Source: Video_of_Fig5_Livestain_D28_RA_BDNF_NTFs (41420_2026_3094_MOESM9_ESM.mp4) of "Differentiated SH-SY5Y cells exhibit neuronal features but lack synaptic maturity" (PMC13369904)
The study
The authors differentiate human SH-SY5Y neuroblastoma cells for up to 28 days with different protocols and examine their neuronal features by immunostaining, electron microscopy, patch clamp and live imaging.

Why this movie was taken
It is one of four live dye recordings (day 21 or 28, with or without extra neurotrophic factors). These cells are at day 28, treated with retinoic acid, then BDNF plus GDNF, CNTF and IGF-1. They were loaded with AM4-64, a membrane dye taken up by endocytosis, during and after a first high-potassium stimulation; non-internalised dye was then quenched. During filming they are stimulated with high-potassium Tyrode's solution. Single panel, confocal, wide pinhole (about 1 µm focal depth); colours appear to code dye intensity (dark blue low, green to yellow-white high). The methods give one image every 2 s for 3 min; the file has 97 frames, so exact timing and stimulus onset are unsure. No clock or scale bar.

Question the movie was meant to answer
What happens to the dye-labelled puncta in neurites during high-potassium stimulation?

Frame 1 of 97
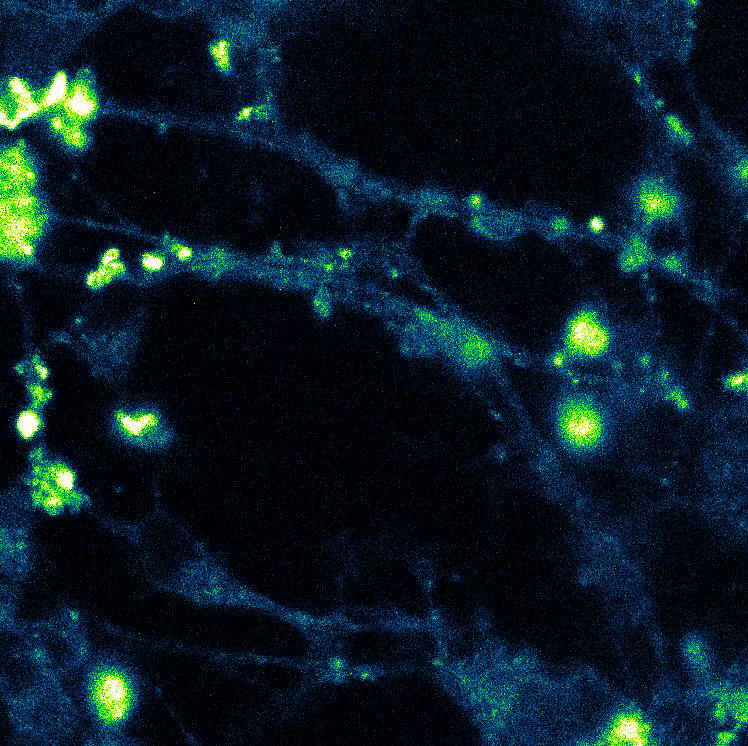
These SH-SY5Y cells, after 28 days of retinoic acid and neurotrophic factors, have built a network of long neurites that run together as bundles, cross and branch between cell bodies. In neurons, high potassium depolarises the membrane and opens voltage-gated calcium channels, and the calcium that enters drives vesicles to fuse. Compensatory endocytosis then retrieves membrane, which is how AM4-64 was trapped during the first stimulation. A second stimulation tests whether the loaded compartments can fuse again: releasable vesicles should lose dye to the medium and their puncta should dim, while endosomes or lysosomes should largely keep it.

At this starting point the dye is still held in discrete stores. Small bright puncta sit in or beside swellings along the neurites, some clustered like varicosities, while the shafts carry only a faint, diffuse signal, probably residual plasma-membrane dye plus small unresolved organelles. The much larger, intensely labelled round bodies and clumps are probably rounded or dying cells, or debris that took up dye, so they are poor reports of release; several are saturated, which could hide modest loss. One frame cannot show whether stimulation has begun, or which puncta are synaptic-like vesicle clusters rather than endolysosomes.

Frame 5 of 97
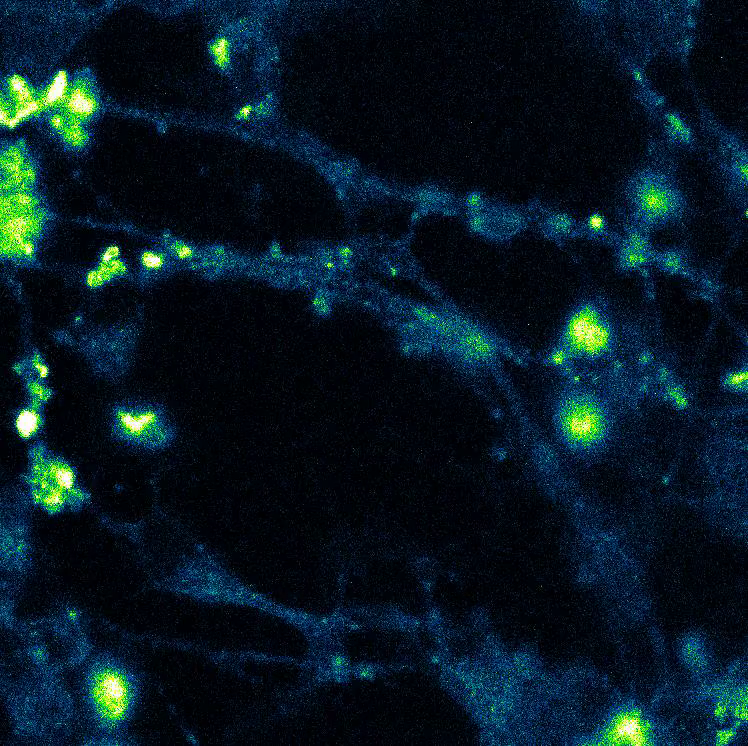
The cells lose a little dye signal over these first frames, but so far the loss does not look like selective vesicle release. Puncta on the upper neurite bundle dim gradually, as do the neurite shafts, the broad dye-filled swelling on the middle bundle and the unsaturated large round bodies, which have no obvious reason to secrete. A loss shared by such different compartments fits photobleaching best, perhaps with dye washing off the plasma membrane or a slight focus drift. Exocytosis should instead hit vesicle-rich varicosities harder than their surroundings.

The punctum beside the upper swelling fades visibly while its compact neighbour stays bright, but that neighbour is near saturation, so the contrast does not yet show that one is releasable and the other not. Nearly all puncta keep their places, so the stores are still largely intact and anchored. Either potassium has not arrived, or any early release is too small to separate from this general decline.

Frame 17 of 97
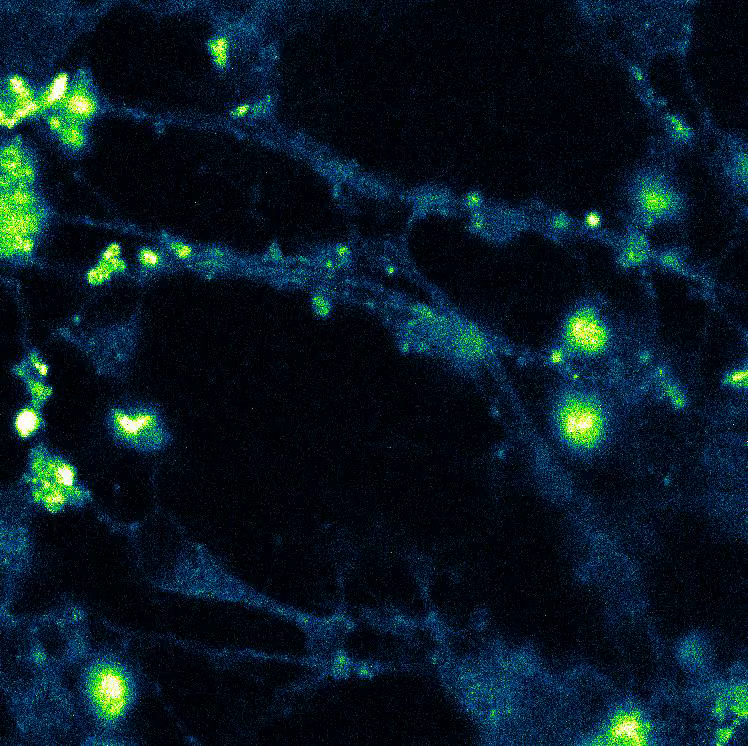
The neurites still hold their AM4-64 stores: the compact punctum on the upper bundle, the puncta by its swelling and the one touching the paired round bodies all persist, without a step of dimming. If potassium has already reached the cells, most visible puncta do not release much of their dye on this timescale. That would suit endolysosomes or a largely non-releasable pool, but a stimulus that has not yet arrived would look the same.

The clearest change is in the lower of the paired round bodies, which brightens by about a quarter, and the neurite shafts regain a little signal too. A slight focus shift is the likeliest cause, since the non-internalised dye was quenched and little should remain for fresh uptake. The punctum hanging below the middle bundle also sharpens and brightens, the opposite of destaining. Against this trend, the brightest punctum at the start of the middle bundle fades slowly, which may be bleaching or a leak rather than release. Focus drift therefore contributes as much as the photobleaching I preferred earlier.

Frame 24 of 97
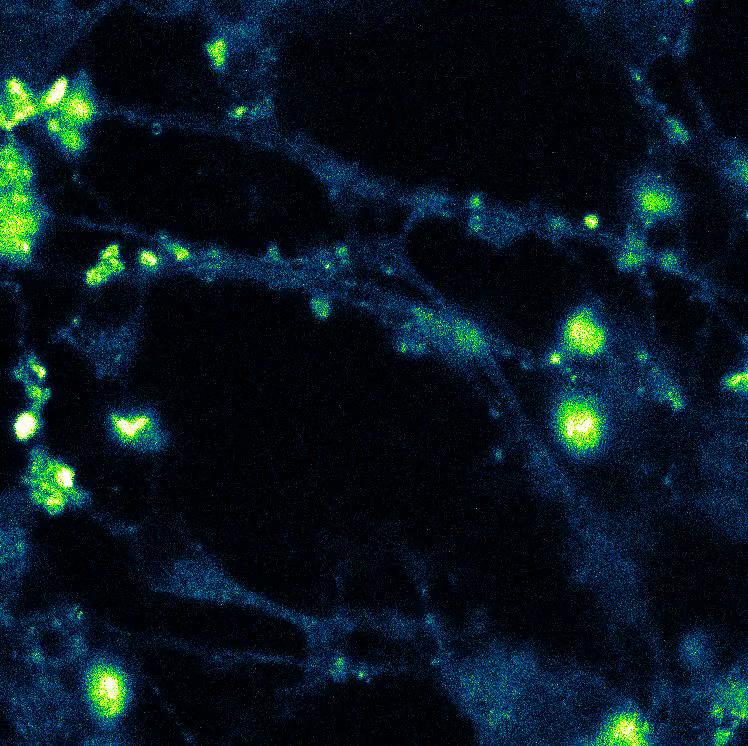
The neurites lose signal together over frames 20-24, but not as vesicle release would make them. The shafts of both bundles dim by roughly 15%, and the chain at the start of the middle bundle dims with them, most clearly its second punctum. Shafts have no large store of vesicles to release, and the dark gaps between neurites darken as well, so the focal plane or the surrounding haze probably changed. Exocytosis at the second punctum could be hidden inside this shared loss.

Focus change is the stronger explanation, because the lower round body keeps gaining brightness while its upper partner does not, and the whole network starts to slide sideways at the same time. The compact punctum on the upper bundle, the vertical pair beside its swelling and the punctum touching the round bodies keep most of their AM4-64. A tiny ring beside the thin upper neurite is also clear. Its dim centre fits membrane dye outlining a vacuole, large endosome or bleb. Most of the visible dye still behaves as a retained store, with stimulus timing unresolved.

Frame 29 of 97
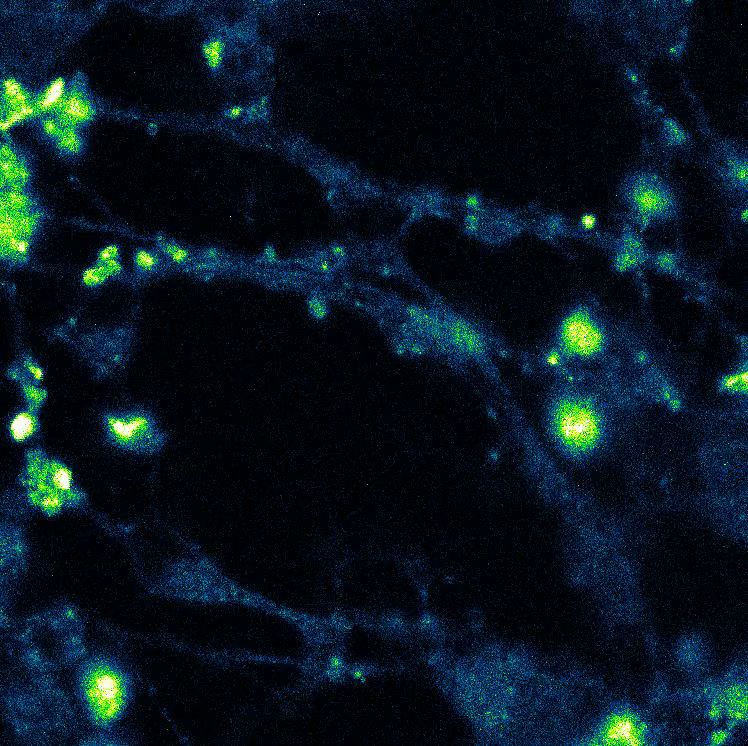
Something disturbs the dish during this interval, and it may be the high-potassium solution: at frame 26 a brief jolt shears the image partway through the scan. The shear is gone by the next frame, but the network is left displaced by a couple of pixels. It was already sliding the same way before the jolt, so the disturbance did not begin there. Adding fluid would do this, though a bump or settling of the stage would look the same. If it was the addition, the earlier slow fading was baseline drift and bleaching, not release.

In the three frames after the jolt, the neurites show no burst of destaining. The compact punctum on the upper bundle, the vertical pair by its swelling and the chain at the start of the middle bundle all stay attached and keep most of their AM4-64. Potassium may still be mixing in, and slow release could follow, so these frames do not yet rule out a releasable pool.

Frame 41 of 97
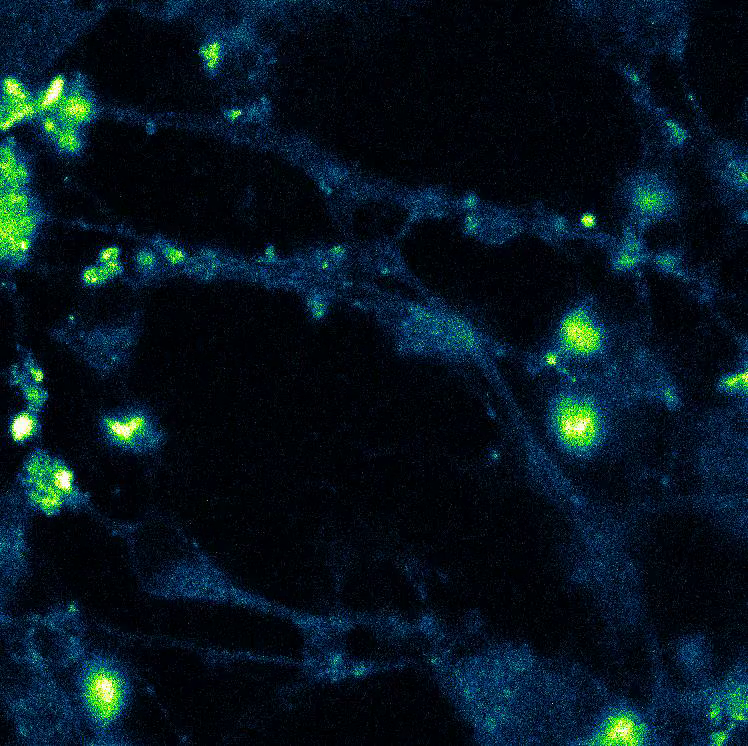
One varicosity on the middle bundle now loses much of its AM4-64 while its neighbours do not, the best candidate so far for release. This punctum, second in the chain where the bundle begins, is still a compact bright spot at frame 31. It falls over the next five frames, about 10 s, to a dimmer, broader, rounder body, then holds steady. The cluster and the punctum flanking it change much less, so bleaching or a field-wide focus shift explains this poorly. If the jolt at frame 26 was potassium arriving, the delay of 10-20 s is plausible for calcium-triggered exocytosis. However, the same punctum already dropped sharply over frames 22-25, before the jolt. A compact organelle leaving the focal plane, or a leaking store, would also leave a broader, dimmer body.

A dye-loaded organelle also travels. From about frame 30 a small punctum runs along the thin neurite beyond the far end of the upper bundle, then stops by frame 40. Movement along one neurite fits motor-driven transport, probably of an endosome or lysosome. The compact upper punctum persists, so any release is patchy and most dye remains retained.

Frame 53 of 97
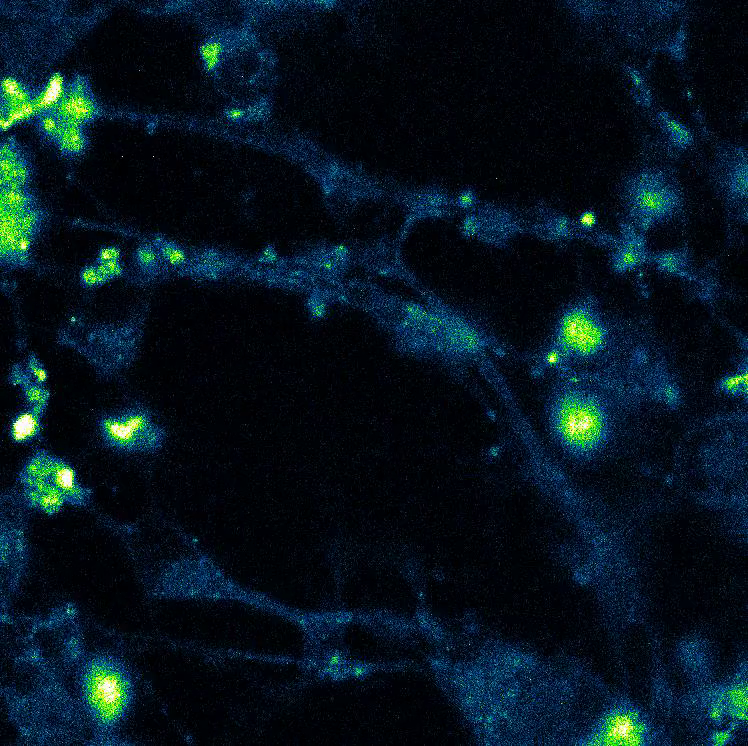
The neurites show no new convincing release of AM4-64 over this interval, and several stores look stronger. The pair on the lower neurite is compact and bright again after softening around frame 41, which fits focus rather than exocytosis. The upper punctum by the swelling on the upper bundle also brightens as its lower partner softens.

A shifted optical section explains these opposite changes best: strands within the middle bundle separate, and dark, probably nuclear areas become clearer in some cell bodies. The candidate releasing varicosity remains visible and does not continue to empty. That fits a small, exhausted releasable pool, but equally an organelle that left focus, so the case for release stays open.

The travelling organelle in the thin neurite beyond the upper bundle is paused, creeping back slightly without losing its dye. In other neurons, endolysosomes move in just such runs and pauses. Most other dye stays in anchored stores, as expected for endolysosomes or vesicles unable to fuse.

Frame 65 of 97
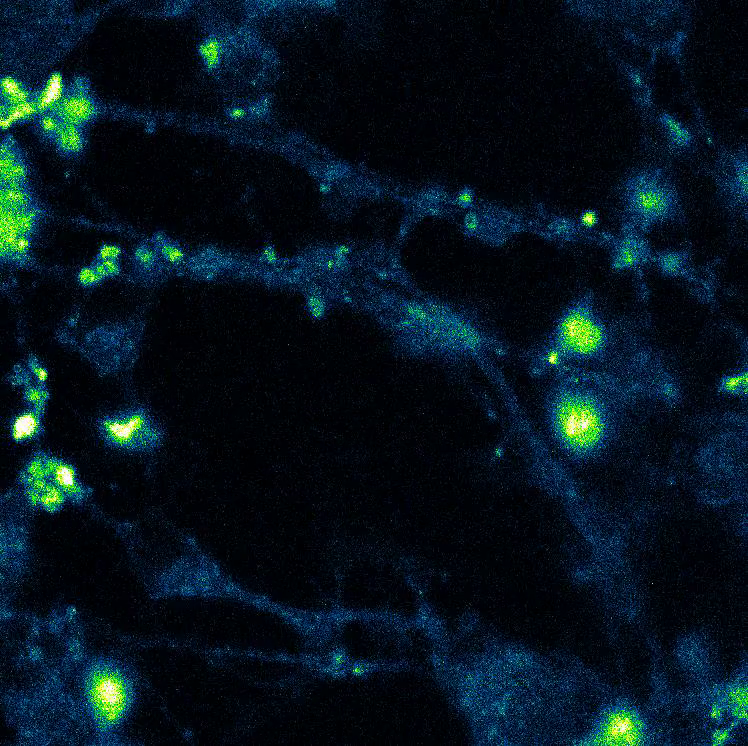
The neurites still release no dye that I can separate from focus, but one store is being carried along. The small punctum that had paused in the thin neurite beyond the upper bundle sets off again at about frame 55. It runs on in its original direction and stays compact and bright. Membrane dye inside a moving punctum suggests an endosome or lysosome pulled by motors along microtubules, not a docked vesicle cluster.

The lower punctum beside the upper swelling is an upright oval with a brighter rim and dim centre. AM4-64 stays in membranes, so a resolvable rim suggests one large compartment, such as a late endosome, vacuole or small bleb. Single synaptic vesicles, about 40-50 nm across, are far too small to appear as rings. The candidate releasing varicosity on the middle bundle remains a dim, broad, filled disc without further loss.

The compact upper punctum and the one touching the round bodies stay bright and anchored, so retention still dominates.

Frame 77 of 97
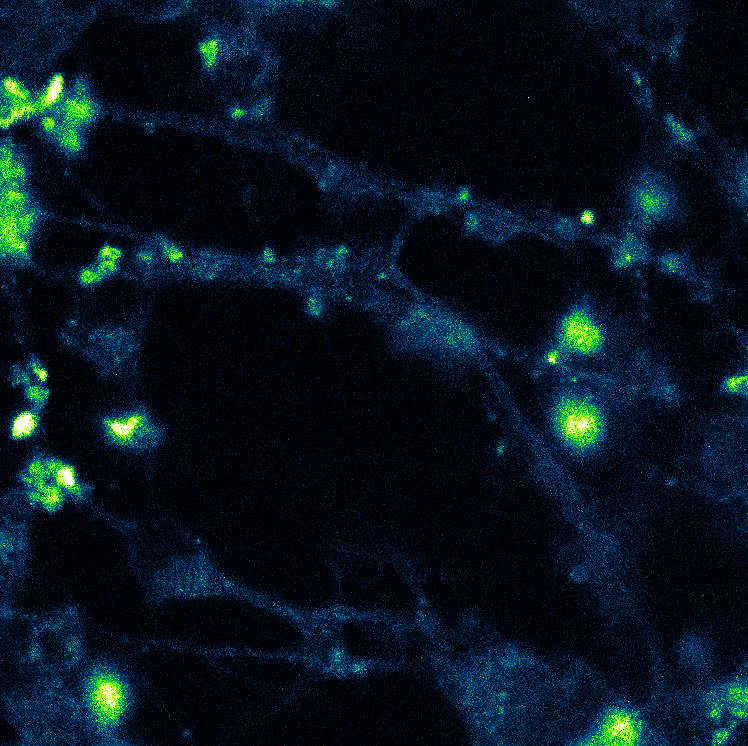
The neurites still keep most of their AM4-64, and no group of varicosities empties together. The compact upper punctum, the chain at the start of the middle bundle and the punctum touching the round bodies stay attached, with at most slight dimming. If the jolt at frame 26 was potassium arriving, about 100 s have passed at the stated rate. In cultured hippocampal neurons, 40 mM potassium unloads FM dye from synapses with a time constant of about 15 s (PMC3824072), so these stores are probably mostly endolysosomal or otherwise unable to fuse. The movie does not show that the cells actually depolarised.

A few small stores weaken: the left-hand punctum of the lower neurite pair softens, and a tiny one within the middle bundle fades. Focus remains a likely cause. The oval by the upper swelling keeps its rim, so it is a stable compartment rather than one that is swelling or filling.

The travelling organelle leaves the thin neurite at about frame 70 and is lost in the broad labelled area at its end, so some endocytic traffic remains active.

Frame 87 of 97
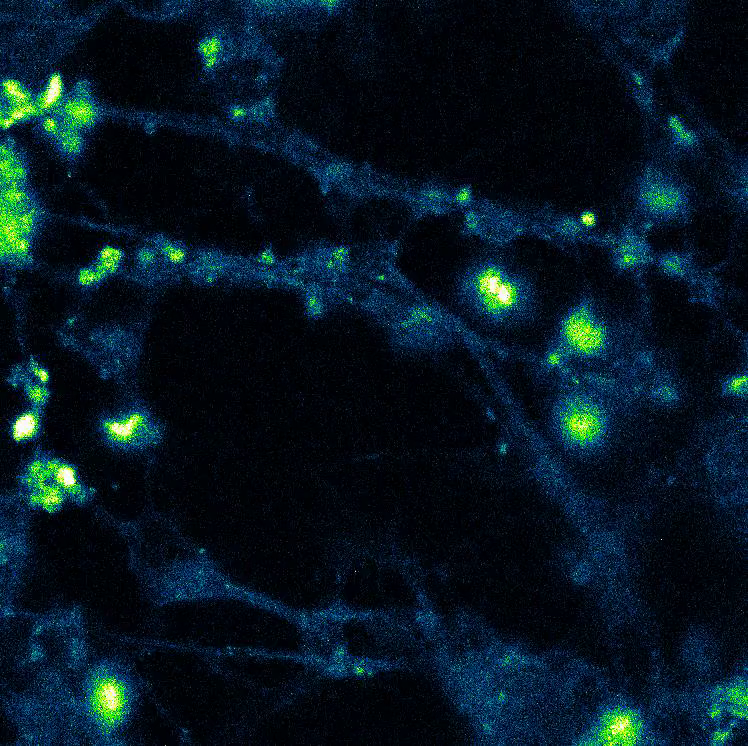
A heavily AM4-64-loaded body swings into the gap between the upper and middle bundles, absent at frame 86 and fully bright at frame 87. Living cells could not build or fill a compartment this large in about 2 s, so it is probably a rounded, dying cell or a clump of debris moved by fluid. In the same step the outer half of the swelling on the middle bundle loses most of its glow, while the inner half beside it hardly changes. A focus shift should dim both halves. The body may therefore have been resting on the bundle just out of focus, adding its glow to the swelling.

The network also shifts: neurite shafts brighten from frame 86, while the lower round body and the punctum touching the round bodies dim abruptly. Within this shift, that drop is weak evidence for exocytosis. The compact upper punctum and the chain on the middle bundle keep their dye.

A fluid disturbance, possibly a solution addition, would explain both changes. This makes the frame 26 jolt a less secure marker of potassium onset, and so weakens my 100 s argument for non-releasable stores.

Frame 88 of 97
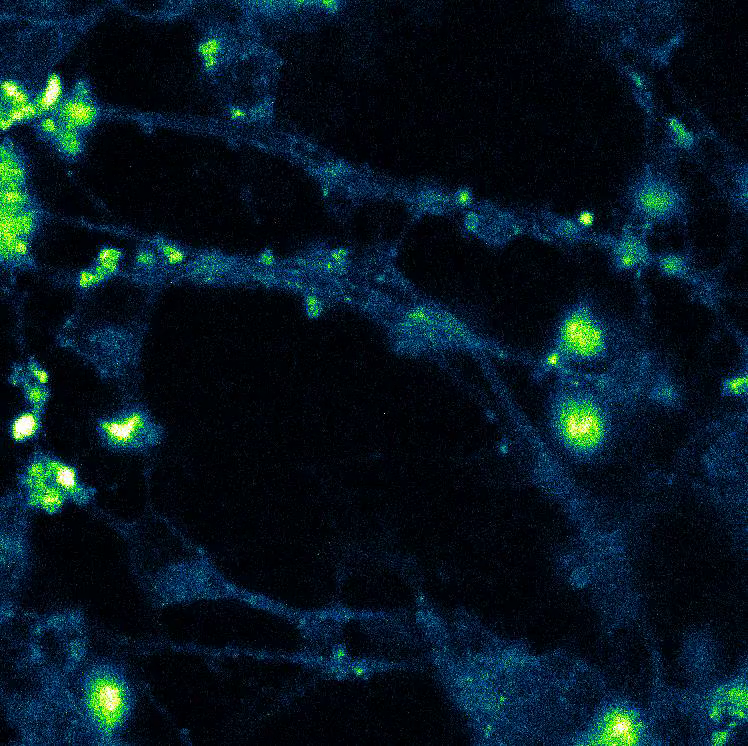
The dye-heavy body is gone from the gap one frame later, about 2 s at the stated rate, leaving the neurites around it intact. Release cannot account for this, because destaining would leave a dimmer body in place. As it leaves, the outer half of the swelling on the middle bundle regains much of its lost glow. This fits a body loosely attached to that bundle and falling back onto it, though debris drifting through at the moment of a focus change is not excluded.

The attached cells partly regain their earlier appearance. The punctum touching the round bodies brightens again, and the lower round body recovers most of its signal. The punctum's abrupt drop at frame 87 was thus a focus effect, not exocytosis: dye lost to the medium could not return within 2 s, with little free dye left to take up. The lower punctum by the upper swelling still shows its rim and dim centre, so it behaves as a stable large compartment.

The compact upper punctum and the middle-bundle chain still hold their AM4-64. A passing fluid disturbance fits, but potassium timing remains unknown.

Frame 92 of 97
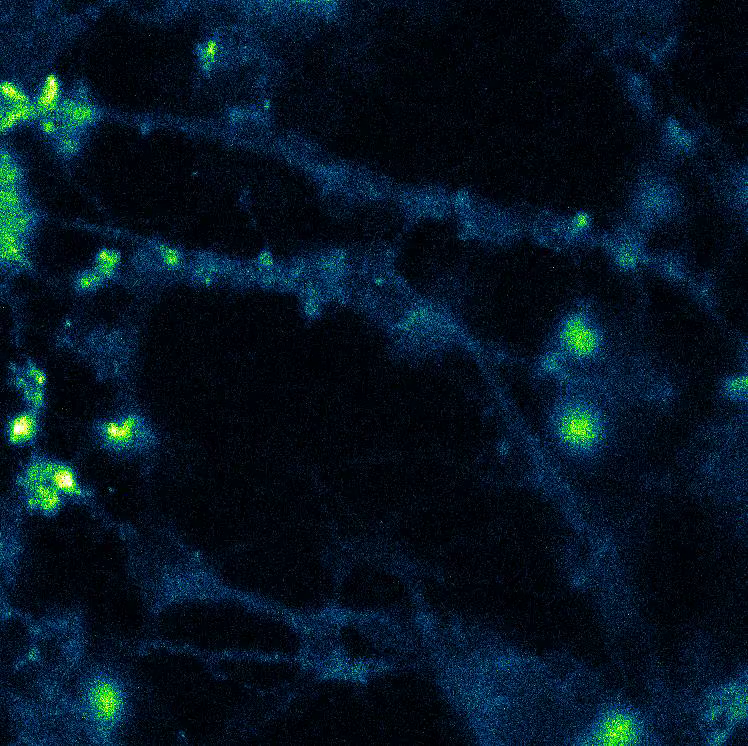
Nearly all the AM4-64 stores weaken together in a single frame step. At frame 92 the compact upper punctum, steady since frame 88, dims sharply, and the punctum touching the round bodies, which had already flickered, is reduced to a faint smudge. The paired round bodies, which probably have no releasable vesicles, lose much of their signal too. The neurite shafts blur but stay visible, and the dark gaps between them fill with haze. A shift of the optical section, which spreads the same dye over more of the image, explains this better than exocytosis or bleaching, although real release could be hidden within it.

Just before the drop, at frame 91, a dye-loaded body appears beside the swelling on the middle bundle while the swelling's outer half is dim. This suggests the same loosely held body has tipped to the other side of the bundle; separate debris remains possible. Either way, fluid is probably moving. That could be potassium being added only now, so earlier retention may partly reflect unstimulated cells. Dimming that persists once focus returns would support release; recovery would argue against it.

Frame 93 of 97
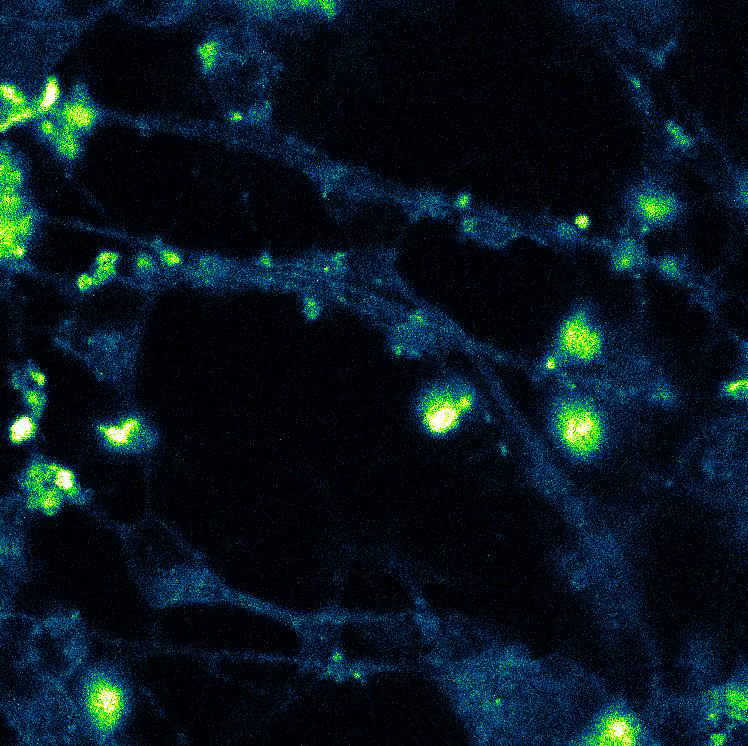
The cells did not release their AM4-64 at frame 92: the stores that dimmed together regain their signal one frame later, about 2 s at the stated rate. The compact upper punctum and the one touching the round bodies are sharp and bright again, and the paired round bodies recover with them. Dye lost by exocytosis could not reload that fast with little free dye in the medium, so this was a focus shift. The candidate releasing varicosity also reappears as a dim, rounded body between its brighter neighbours, so it keeps some dye-bearing membrane.

A heavily loaded body with a small attached bud now lies below the middle bundle. Its form suits a dying, blebbing cell or debris clump. It matches the frame 87 body in size and brightness, and the outer half of the bundle's swelling stays dim while it is away. It is therefore probably the same body, swinging about the bundle on a loose attachment rather than drifting freely. Moving fluid remains plausible, but potassium timing is still unknown, and retention still dominates.

